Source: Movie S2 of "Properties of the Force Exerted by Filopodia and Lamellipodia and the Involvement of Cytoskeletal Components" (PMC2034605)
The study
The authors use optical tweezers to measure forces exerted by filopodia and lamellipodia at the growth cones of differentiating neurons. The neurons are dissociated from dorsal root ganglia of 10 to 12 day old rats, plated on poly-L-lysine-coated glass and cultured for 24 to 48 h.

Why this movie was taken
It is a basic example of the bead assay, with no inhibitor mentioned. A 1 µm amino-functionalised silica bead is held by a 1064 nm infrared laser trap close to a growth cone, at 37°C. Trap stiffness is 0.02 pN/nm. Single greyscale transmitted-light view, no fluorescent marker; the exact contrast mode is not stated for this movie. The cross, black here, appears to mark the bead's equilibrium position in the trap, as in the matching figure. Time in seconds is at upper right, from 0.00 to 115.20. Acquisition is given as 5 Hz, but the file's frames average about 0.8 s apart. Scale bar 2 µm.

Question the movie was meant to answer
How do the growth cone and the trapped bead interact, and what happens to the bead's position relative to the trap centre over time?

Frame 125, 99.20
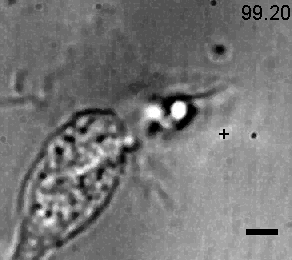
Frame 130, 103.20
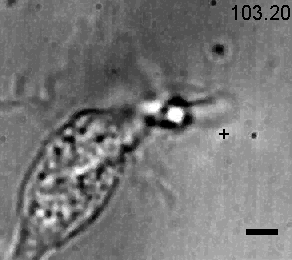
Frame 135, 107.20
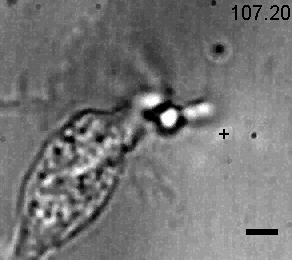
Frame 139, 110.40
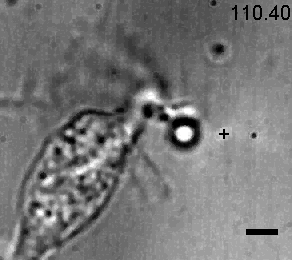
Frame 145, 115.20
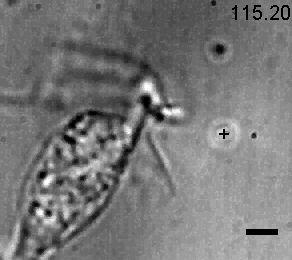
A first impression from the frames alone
A corrugated sheet unfolds and swings rearward around the junction, beginning before the bead is released. Seen: faint dark stripes arise at the fold junction by about 105 s, become stronger by 110 s, and by 115 s form several near-parallel bands, about 2 µm apart by eye, lying over the rear side. The bead pivots about the same junction and its bridge splits during this sequence. Inference: a lifted lamella may be buckling or carrying rib-like actin bundles, and its rotation could have levered or peeled the bead loose. Opposite action is also possible, with adhesion failure letting the sheet spring back, although its early appearance favours an ongoing swing.

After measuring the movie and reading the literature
Striped flap appears before, swings after, bead release
In one movie of a growing nerve tip, an out-of-focus flap appeared about seven seconds before a stuck bead came free, but its clear backward swing and its full set of stripes came only after the release, so the movie does not show that the swing freed the bead.

The central timing claim did not survive the last test. A rat sensory-neuron growth cone pulls a trapped bead into a bunch of folds and lets it go near the movie's end. The first reader proposed that a striped sheet beside the folds was already swinging rearward before the bead was lost, and may have levered it loose.

A faint band does appear early. It is visible from 102.4-103.2 s and strengthens until 108.8 s. The bead parts from the fold between 108.8 and 109.6 s. But when the band's orientation is measured without choosing a pivot, it shows no trend before release: 136° at 102.4 s, 133° at 108.8 s, slope 0.06°/s. My earlier measurement gave about 3°/s, and a striking opposite rotation of bead and band, but it used the fold junction as a pivot, and the junction was rising. With that shared pivot removed, the correlation falls from -0.97 to 0.08. A fixed pivot still gives some early turning, so a small pre-release turn is not excluded.

The clear swing, from 132° to 169°, runs from 109.6 to 115.2 s, after release, and both methods agree on it. The several parallel bands are strong only at 113.6-115.2 s, 1.5-1.7 µm apart. So the levering idea is not supported, and the opposite idea, that losing the bead lets the flap turn, is open again. The turn is gradual, which argues against a simple elastic snap. Force cannot help: the bead was 3.3-3.8 µm from the trap centre, beyond the authors' 400 nm range.

The stripes are probably raised filopodia or veil ridges seen out of focus. Similar parallel structures appear in this cell at 23-43 s. Near-equal spacing and a closed rim in Fig. 1c argue against single-edge fringes, but without depth or label neither ribs nor buckles nor a single sheet is shown.

The source paper prints the bands in Fig. 1c without comment. None of five other movies shows the event on sampled frames, and none offers a fair test. Later work from the same group reports that sensory-neuron lamellipodia lift and ruffle as they retract and rise by 3-5 µm. What is left is one example, in one cell, of a known behaviour: a lifted flap that starts to show before a bead is freed and folds back afterwards.

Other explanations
1. Release (or loss of a tether) lets the flap swing back: the timing fits, since orientation turns clearly only from frame 138-139. Against: the band was already appearing for 6-7 s, and the turn is gradual over nearly 6 s rather than a snap. About 30% as a contributor, overlapping the main reading; undecided. 
2. The flap's rotation levers or peels the bead off: the test it needs, rotation before release, came out at 0.06°/s pivot-free. Only a pivot-dependent turn supports it. About 5%. 
3. Bead and band scissor about one joint: my earlier reading (r = -0.97) failed the pivot-free test (r = 0.08). Rejected. 
4. Diffraction fringes from one edge: against, nearly equal spacing (25, 24 px) and a closed far rim in Fig. 1c. For: the contrast is defocused throughout and no z-stack exists. About 10-15% for the inner bands. 
5. Separate lifted filopodia or bundles rather than one sheet: about 35%, nested in the main reading. Buckled single sheet: about 15%. Neither testable here.

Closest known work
PMC4713067 (opened), nearest: DRG growth-cone lamellipodia lift up and ruffle during retraction, height measured by defocus. Same: neuron type, lab, lifting of the retracting lamella. Left as new: only one example of a banded flap turning rearward around the time a bead is freed. 
PMC3749134 (opened): DRG lamellipodia move in 3D and lift 3-5 µm, with vertical force; no banded flap or release timing. 
PMC5736583 (opened): filopodia of growth cones rotate as they retract, at 'a few degrees per second'; similar speed, but axial filopodial rotation in 3D, not testable here. 
PMC11507850 (not opened; search summary only): linear ruffles with spike-like columns and veils.

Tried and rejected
Scissor-like opposite rotation of bead and band: came from measuring both about one moving pivot; rejected by the pivot-free test. A swing preceding release: downgraded for the same reason. Rigid lever: not supported. Drift and repeated frames rejected. First debris window was misplaced, redone. Automatic band tracking jumped to another minimum at frames 140-145 and a check took the bead as pivot at frame 137; these values were not used. The structure-tensor window may include some of the rising fold in the last frames, but two windows agree there. Before frame 129 its coherence is low and angles are unreliable.

